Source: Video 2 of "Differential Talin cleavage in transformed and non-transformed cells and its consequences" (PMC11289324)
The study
The authors express talin tagged at both ends in human melanoma lines and in non-transformed human foreskin fibroblasts, to study cutting of talin by the protease calpain and its relation to focal adhesions and cell growth.

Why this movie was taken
It is a representative dual-colour FRAP (fluorescence recovery after photobleaching) recording. A living A375P melanoma cell expresses GFP-Talin-mCherry with a mutated N-terminal calpain site (L432G). GFP marks the talin N-terminus (head end), mCherry the C-terminus (rod end). Both colours in the same focal adhesion are bleached and imaged simultaneously by TIRF with two cameras (60x/1.49 objective). The file is one small panel, apparently a green/red overlay in which yellow means both signals. Stated interval 100 ms per frame, 407 frames; no printed clock or scale bar.

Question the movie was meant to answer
After bleaching, how do the GFP and mCherry signals of this mutant talin behave over time in a focal adhesion, and do the two colours behave alike?

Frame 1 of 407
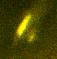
Talin joins this melanoma cell's integrins to its actin: the N-terminal head binds the integrin tail at the membrane, while the long rod reaches inward to bind actin and vinculin. Talin molecules normally bind, stay a while and leave, so a focal adhesion can keep its shape while its parts turn over. Calpain can cut wild-type talin in the linker between head and rod, and in other work the L432G mutation makes that site partly resistant, not uncuttable (PMC3319578). With GFP on the head and mCherry on the rod end, bleaching both asks how fast unbleached talin replaces the darkened molecules, and whether the two ends return together, as expected if intact molecules exchange, or separately, as cut fragments could.

At this moment one elongated adhesion is densely loaded with talin, both tags strong along its length, so it is probably still unbleached. A smaller, fainter adhesion beside it holds less talin. The weak signal around them probably includes talin near the membrane or in the cytoplasm, the pool that could supply replacements. The overlap fits intact talin but cannot prove it, since separate head and rod fragments could share an adhesion. The slight mismatch of the tags along its flanks may be camera misalignment, so I would not read it as head–rod separation.

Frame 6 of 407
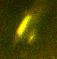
The adhesion's talin load holds steady over this half second: both tags stay strong along the long adhesion, and the smaller one beside it keeps its weaker load, with only flicker between frames. No bleaching has happened yet, so this is the baseline against which recovery will be judged.

Steady signal does not mean talin is locked in place. Bound molecules may be leaving and being replaced at equal rates, and with every copy still fluorescent that exchange is invisible. In fibroblast adhesions talin turns over at about 0.015 per second, a time constant of roughly a minute (PMC12088951), so little net change is expected in 0.5 s. The long adhesion's core is clipped by the display, mCherry over more of it than GFP, which hides any small gain or loss there and makes the true starting load higher than it looks.

The slight excess of mCherry along one flank persists, which fits a fixed camera offset better than fragments separating, though a stable difference in the adhesion is not excluded.

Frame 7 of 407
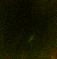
The laser has now bleached the talin in the long adhesion: within one frame both the GFP on the head and the mCherry on the rod end drop to near background. An adhesion could not release all its talin in about 100 ms, so the dark molecules are almost certainly still holding integrin and actin. From here, returning signal should mainly report unbleached talin binding as dark copies leave.

The smaller adhesion was hit less completely, keeping a faint trace that is mostly GFP. mCherry probably bleached more fully there; this is no sign of heads staying while rods leave, but each tag should be judged against its own post-bleach level.

The surrounding talin pool darkens too, with more signal left toward one edge and corner of the field. The bleach was probably broader than the adhesion, perhaps with some mixing of bleached molecules, so early recovery may include diffusion from farther away as well as binding.

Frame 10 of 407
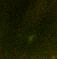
Unbound talin is probably starting to diffuse back into the bleached zone, while the adhesion itself has yet to regain visible talin. Over these 0.3 s the darkest area gains in both GFP and mCherry, as a broad haze without the outline of the long adhesion: signal along its track is no higher than on the cell beside it. The haze returns most strongly past the long adhesion's far end, where a broad band of talin lay before the bleach. Free talin, though a large protein, can cross a micrometre or so in a fraction of a second. Refilling adhesion sites is slower, because dark copies must first let go of integrin and actin.

The rise is small, about 6–7% of what the zone lost, but real in both tags. Some could come from fluorophores recovering from a reversible dark state rather than from new molecules arriving, since such photoswitching acts over seconds (PMC4169462). Both tags brighten together, which fits intact talin entering, but the interval is too short to compare their rates.

The smaller adhesion brightens by about as much as the cell around it, so its GFP-rich trace still looks mainly like residual unbleached talin with haze added, rather than heads returning ahead of rods.

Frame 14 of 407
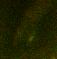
Unbleached talin keeps seeping back, and the first new copies are probably binding along the long adhesion, only 0.4–0.7 s after the bleach. Both tags in its zone gain clearly over these 0.4 s, and a faint, broken diagonal band now rises above the cell on both sides. The band is shallow, holding about 6–7% of the adhesion's former excess over its surroundings, and broader than the adhesion was. It also runs on past the adhesion's far end, where talin haze lay before the bleach. Part of it is therefore probably loosely held or free talin refilling that strip, with captured talin on top; reviving fluorophores could add to both.

The smaller adhesion strengthens a little too, with some mCherry joining the GFP. Rods as well as heads are probably returning there, as intact talin would require, though its signal is weak. Most sites evidently still hold dark talin, so binding turnover is much slower than diffusion here, and the two ends cannot yet be ranked.

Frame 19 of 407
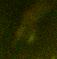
Unbleached talin is now probably binding in the long adhesion, about 1.2 s after the bleach. The faint diagonal band has kept its course over this half second and become more continuous, along the line the adhesion held before bleaching. Its excess over the cell beside it has grown to about 10–14% of the starting value, which suggests capture by integrin or actin at vacated sites. Not all of the band is captured talin, because it is broader than the adhesion and continues beyond its far end, and the cell alongside has regained nearly 40% of its own lost signal. Fluorophores reviving on talin that never left could also draw the adhesion's outline, so some of this gain may not be exchange.

Both tags contribute to the band, as whole talin entering would require. Its lean toward mCherry is patchy and could reflect unequal bleaching or display scaling, so it does not show rods arriving ahead of heads.

The smaller adhesion keeps its trace in every frame, slightly broader and still GFP-rich, but with mCherry now persisting, which supports rod signal there too. Both adhesions remain far below their starting load, so most bound talin has evidently not yet been replaced.

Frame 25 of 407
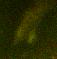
Talin keeps refilling the long adhesion, now about 1.8 s after the bleach. Over this 0.6 s the band holds its course in every frame and stands out more clearly, its excess over the neighbouring cell rising to about 15–19% of the starting value. The neighbouring cell is also still filling, now at nearly half of its own lost signal, so free talin drifting in supplies a good part of the brightening and retention at vacated sites supplies the rest. Reviving fluorophores could still contribute. The adhesion remains far below its starting load, so most bound talin has probably not exchanged.

The end of the long adhesion nearest the smaller one is now its brightest part. Talin may bind or turn over faster there, but a denser starting load or uneven bleaching could do the same, and display clipping hid any starting difference.

GFP and mCherry overlap along most of the band, so head and rod are returning to the same place, as intact talin would. A slight mCherry lean persists on average, but mCherry was also the more clipped tag before the bleach, so it does not show rods arriving first. The smaller adhesion gains in both tags, though part of that is haze, and it stays GFP-rich.

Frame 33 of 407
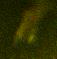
Talin exchange in the long adhesion continues, about 2.6 s after the bleach. Over this 0.8 s the band gains in both tags and now has a clear edge against the cell beside it. The cell is still filling too, to a little over half of its lost signal, but the adhesion gains somewhat more. As that contrast grows, simple diffusion explains less of the recovery, and retention at integrin or actin sites explains more. The adhesion has regained only about a fifth to a quarter of its excess over the cell, so many dark copies probably remain bound.

GFP and mCherry rise together along the band's middle, as intact L432G talin would. mCherry leans repeatedly toward the outer flank and tip of the end near the smaller adhesion. I would treat this edge as a persistent offset, probably camera misalignment as before the bleach, rather than rods arriving alone.

The smaller adhesion is clearly brighter and less GFP-dominated, mCherry gaining somewhat more than GFP, so its rod signal is probably catching up from its deeper bleach.

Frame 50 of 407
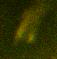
Unbleached talin is still accumulating in both adhesions, about 4.3 s after the bleach. Over these 1.7 s the long adhesion gains along its length, somewhat more in its half nearest the smaller one. The cell around it brightens by about half as much, reaching nearly two-thirds of what it lost. With much of the free talin already back nearby, the pace is probably set increasingly by how often dark copies let go of integrin and actin. The adhesion has regained only about a quarter to a third of its excess over the cell, so most talin bound at the bleach has probably not yet been replaced.

The smaller adhesion is more compact and somewhat brighter. Its mCherry is clear in the latest frame, so rod ends are present there too, and on average the GFP–mCherry balance is nearly even. mCherry now sits on the same side of both adhesions, with GFP opposite. A shared direction strengthens the case for camera offset over head–rod separation. Both ends are returning, as intact talin would, though an overlay this dim cannot rank their rates.

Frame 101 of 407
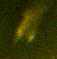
Bound talin is still being replaced, and by about 9.4 s after the bleach both adhesions have clearly regained more of it. Over these 5.1 s the long adhesion brightens by similar amounts in both halves, so the end nearest the smaller one keeps the lead it already had, while the surrounding cell stays nearly level. A gain this late, confined to adhesions, fits dark copies leaving and fluorescent ones taking their sites. Fluorophore revival, which acts over seconds (PMC4169462), becomes a weaker explanation. The long adhesion has regained about 35–40% of its excess over the cell, so slowly exchanging talin probably still holds many sites.

The smaller adhesion now carries GFP and mCherry in every frame and is no longer consistently GFP-dominated, so its early imbalance probably came from unequal bleaching. mCherry still fringes the same flank of both adhesions, as camera offset would produce. In the long adhesion mCherry stands slightly high relative to GFP, but the ratio is steady through this interval, so neither tag is pulling ahead. Head and rod recover in the same places over a similar period, as intact L432G talin would, but small rate differences or some separate fragments could go unseen.

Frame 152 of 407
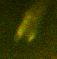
Talin recovery has slowed but not stopped: between about 9.4 and 14.5 s after the bleach the long adhesion gains about 3–4% of its starting excess over the cell, less than half of the previous five seconds' gain, and the smaller one also rises. The gain is hard to see between single frames but stands clear of flicker when the interval is taken together. The talin that exchanges within seconds has probably been largely replaced, and copies that release integrin and actin more slowly now set the pace. In fibroblasts talin turnover has a time constant of roughly a minute (PMC12088951), so a continuing slow climb is expected. The long adhesion keeps its brighter end next to the smaller one and its overall outline, still well below its starting load.

GFP and mCherry rise by equal amounts in the long adhesion, and their ratio stays flat, so neither tag pulls ahead. Head and rod ends slow together, as they would if intact L432G talin exchanges as one molecule, although cut fragments with similar kinetics would look the same. The mCherry-rich flank does not widen, so it still reads best as camera offset.

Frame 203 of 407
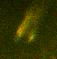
Talin in the long adhesion goes on being replaced at the same slow pace: between about 14.5 and 19.6 s after the bleach it gains another 3–4% of its starting excess over the cell, somewhat more in the end nearest the smaller adhesion. The smaller adhesion also gains modestly. The adhesions keep their place and outline, so the slow return is not explained by visible disassembly or sliding. The remaining dark talin is probably a longer-lived bound pool that is still letting go; in other work, active vinculin bound to the rod slows talin turnover in adhesions (PMC4686655). The surrounding cell shows no fall, so imaging light is not visibly draining the signal, though inflow from outside could mask such a loss.

mCherry looks stronger in the long adhesion in some frames and nearly balanced in others, but averaged over the interval the ratio of the tags has not moved, so this is flicker around a steady value rather than rod ends pulling ahead. The mCherry fringe lies on the same flank of both adhesions, as camera offset predicts. Head and rod ends therefore still climb together within what this overlay can resolve, which fits intact L432G talin without excluding some cut molecules.

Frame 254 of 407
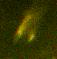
Talin in the long adhesion nearly pauses between about 19.6 and 24.7 s after the bleach. GFP creeps up by about 2% of its starting excess and mCherry by less than that can be resolved, with no gain in the half farther from the smaller adhesion. The smaller adhesion, by contrast, goes on gaining in both tags and approaches its starting load. The cell around them dims very slightly at the same time, so a small change in focus or illumination could hide some of the long adhesion's gain; a true plateau cannot be read from five seconds. The two adhesions differ in pace, probably because the smaller one was bleached less fully, holds looser talin or is recruiting more.

Single frames swing between an mCherry-rich core and even overlap, but the average ratio in the long adhesion holds, so rod ends did not pull ahead of heads. The narrow mCherry fringe on the same flank persists, as camera offset predicts. Both adhesions keep their place and outline, and head and rod still behave alike at this resolution.

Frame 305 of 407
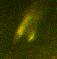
Talin exchange in the long adhesion resumes its climb between about 24.7 and 29.8 s after the bleach. Both tags gain about 5% of the starting excess over the cell, by nearly equal amounts in the two halves, so the preceding pause was not the end of recovery. The adhesion has now regained roughly half of that excess, and dark copies are evidently still leaving. The surrounding cell rises only slightly, so the gain is mostly in the adhesion.

The smaller adhesion gains as well and is now close to its starting load. It looks GFP-rich in some later frames while the long one shows a stronger mCherry core. On average, however, the ratio of the tags in each adhesion is where it has been: slightly mCherry-high in the long one, even in the small one. A steady difference set early points to unequal bleaching and display clipping rather than to heads or rods exchanging faster, though a fixed local difference in cut talin is not excluded.

At the long adhesion's far end, mCherry now fringes one side and GFP the other in some frames. Paired fringes are what a camera offset produces, so head and rod still appear to behave alike.

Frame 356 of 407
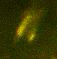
Talin in the long adhesion gains slowly between about 29.8 and 34.9 s after the bleach, by some 2% of its starting excess over the cell. All of it is in the half nearest the smaller adhesion; the farther half looks fuller in the latest frame, but its average has not changed. Talin may exchange faster at the near end, or the far end may simply be lagging through another uneven stretch. The smaller adhesion gains slightly and is at about its starting load. Both adhesions hold their place and outline, so the long one persists while part of its talin stays bound for longer than has yet been followed. The cell around it is steady, so imaging bleach is not obvious, though inflow could offset it.

The mCherry core of the long adhesion comes and goes between frames, and the smaller adhesion's GFP lean does too, but neither average ratio drifts. That supports noise over progressive local cleavage. mCherry still fringes the same flank, as camera offset predicts, so head and rod of the L432G talin remain together at this resolution.

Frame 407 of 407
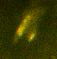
Talin in the long adhesion is still being replaced when the recording ends, about 40 s after the bleach. In these last 5 s both halves gain again, by about 4–6% of the starting excess over the cell, bringing the adhesion to somewhat over half of that excess. The smaller adhesion no longer rises; it sits at about its starting load. Both persist in place. The long adhesion's missing talin is therefore probably a slowly exchanging pool, not shown to be immobile, since no plateau has been reached. The surrounding cell has itself settled about a fifth or more below its pre-bleach level, so the bleach removed part of the supply and a full return would not be expected.

Single frames still swing toward mCherry in the long adhesion's core and toward GFP in the smaller one's, but the average ratio in each has stayed within a few percent since about 4 s. mCherry still fringes the same flank of both, as camera offset predicts.

Overall, head and rod signals returned to the same sites, rising quickly for about five seconds and then slowly together to the end. That fits intact L432G talin exchanging as one molecule, but ranking final fractions or excluding some cut talin needs unclipped, separate intensity curves and wild-type talin in the same cells.

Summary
Talin links integrins to actin, and an adhesion can persist while individual talin molecules come and go. In this A375P cell, one long adhesion and a smaller neighbour held steady loads of L432G talin for the first 0.5 s. At about 0.6 s the bleach darkened GFP on the head and mCherry on the rod end, nearly completely in the long adhesion and less so in the smaller. Within 0.3 s a diffuse haze was returning, probably free talin, perhaps with some fluorophore revival. By 0.4–0.7 s after the bleach a shallow band rose along the long adhesion's track, as expected when unbleached talin binds vacated sites. Recovery was then biphasic: a fast part over about five seconds, much of it the surrounding pool, and a slow, uneven climb that continued to the end without a plateau. At 40 s the long adhesion kept its place and had regained a little over half of its talin excess over the cell, while the smaller one was back to about its starting load. The slow part fits talin turnover of roughly a minute in fibroblast adhesions (PMC12088951).

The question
The movie answers this partly. Both tags fall together at frame 7, return to the same adhesions from about frames 11–14, rise fast to about frame 50 and then climb slowly together to frame 407. In the long adhesion the ratio of mCherry to GFP settles by about 4 s and then stays flat within a few percent, so neither end steadily outpaces the other; this fits intact mutant talin exchanging as one molecule. mCherry's apparent recovery there is somewhat higher (about 0.6 against 0.5 of the starting excess), but mCherry was clipped over more of the adhesion at the start, which inflates it, and the smaller adhesion does not show this lead. Final fractions therefore cannot be ranked. The incomplete return is not an immobile fraction: recovery was unfinished, and the surrounding pool itself settled about a fifth or more below its start. The mCherry fringe, present in frame 1, is probably camera offset. Whether resistance to calpain matters cannot be judged without wild-type talin in the same cells.

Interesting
The smaller adhesion returns to about its starting load by 35–40 s (frames 1 and 407) although the pool around it stays dimmer, while the long one does not. It kept about a quarter of its signal through the bleach, and may also hold looser talin or be growing. Confidence is low to moderate. Uniformly bleaching adhesions of known age and size, with an unbleached reference, would test this.

The long adhesion's end nearest the smaller one takes an early lead (frames 19–50) and keeps it to the end; the farther half does not catch up. Talin turnover may vary with position or actin load. Confidence is low to moderate, since display clipping hides the starting density and bleach depth may differ. Normalised recovery along the axis, with an actin marker and mild myosin inhibition, would help.

Faint talin beyond the long adhesion's farther end regains about 70% of its loss within some 4 s and then stays roughly level while the adhesion goes on climbing (frames 50, 203 and 407). It therefore behaves like free or loosely held talin, perhaps in a thicker strip of cell, more than like adhesion sites. Confidence is moderate; co-imaging F-actin, integrin and a soluble volume marker could distinguish these.

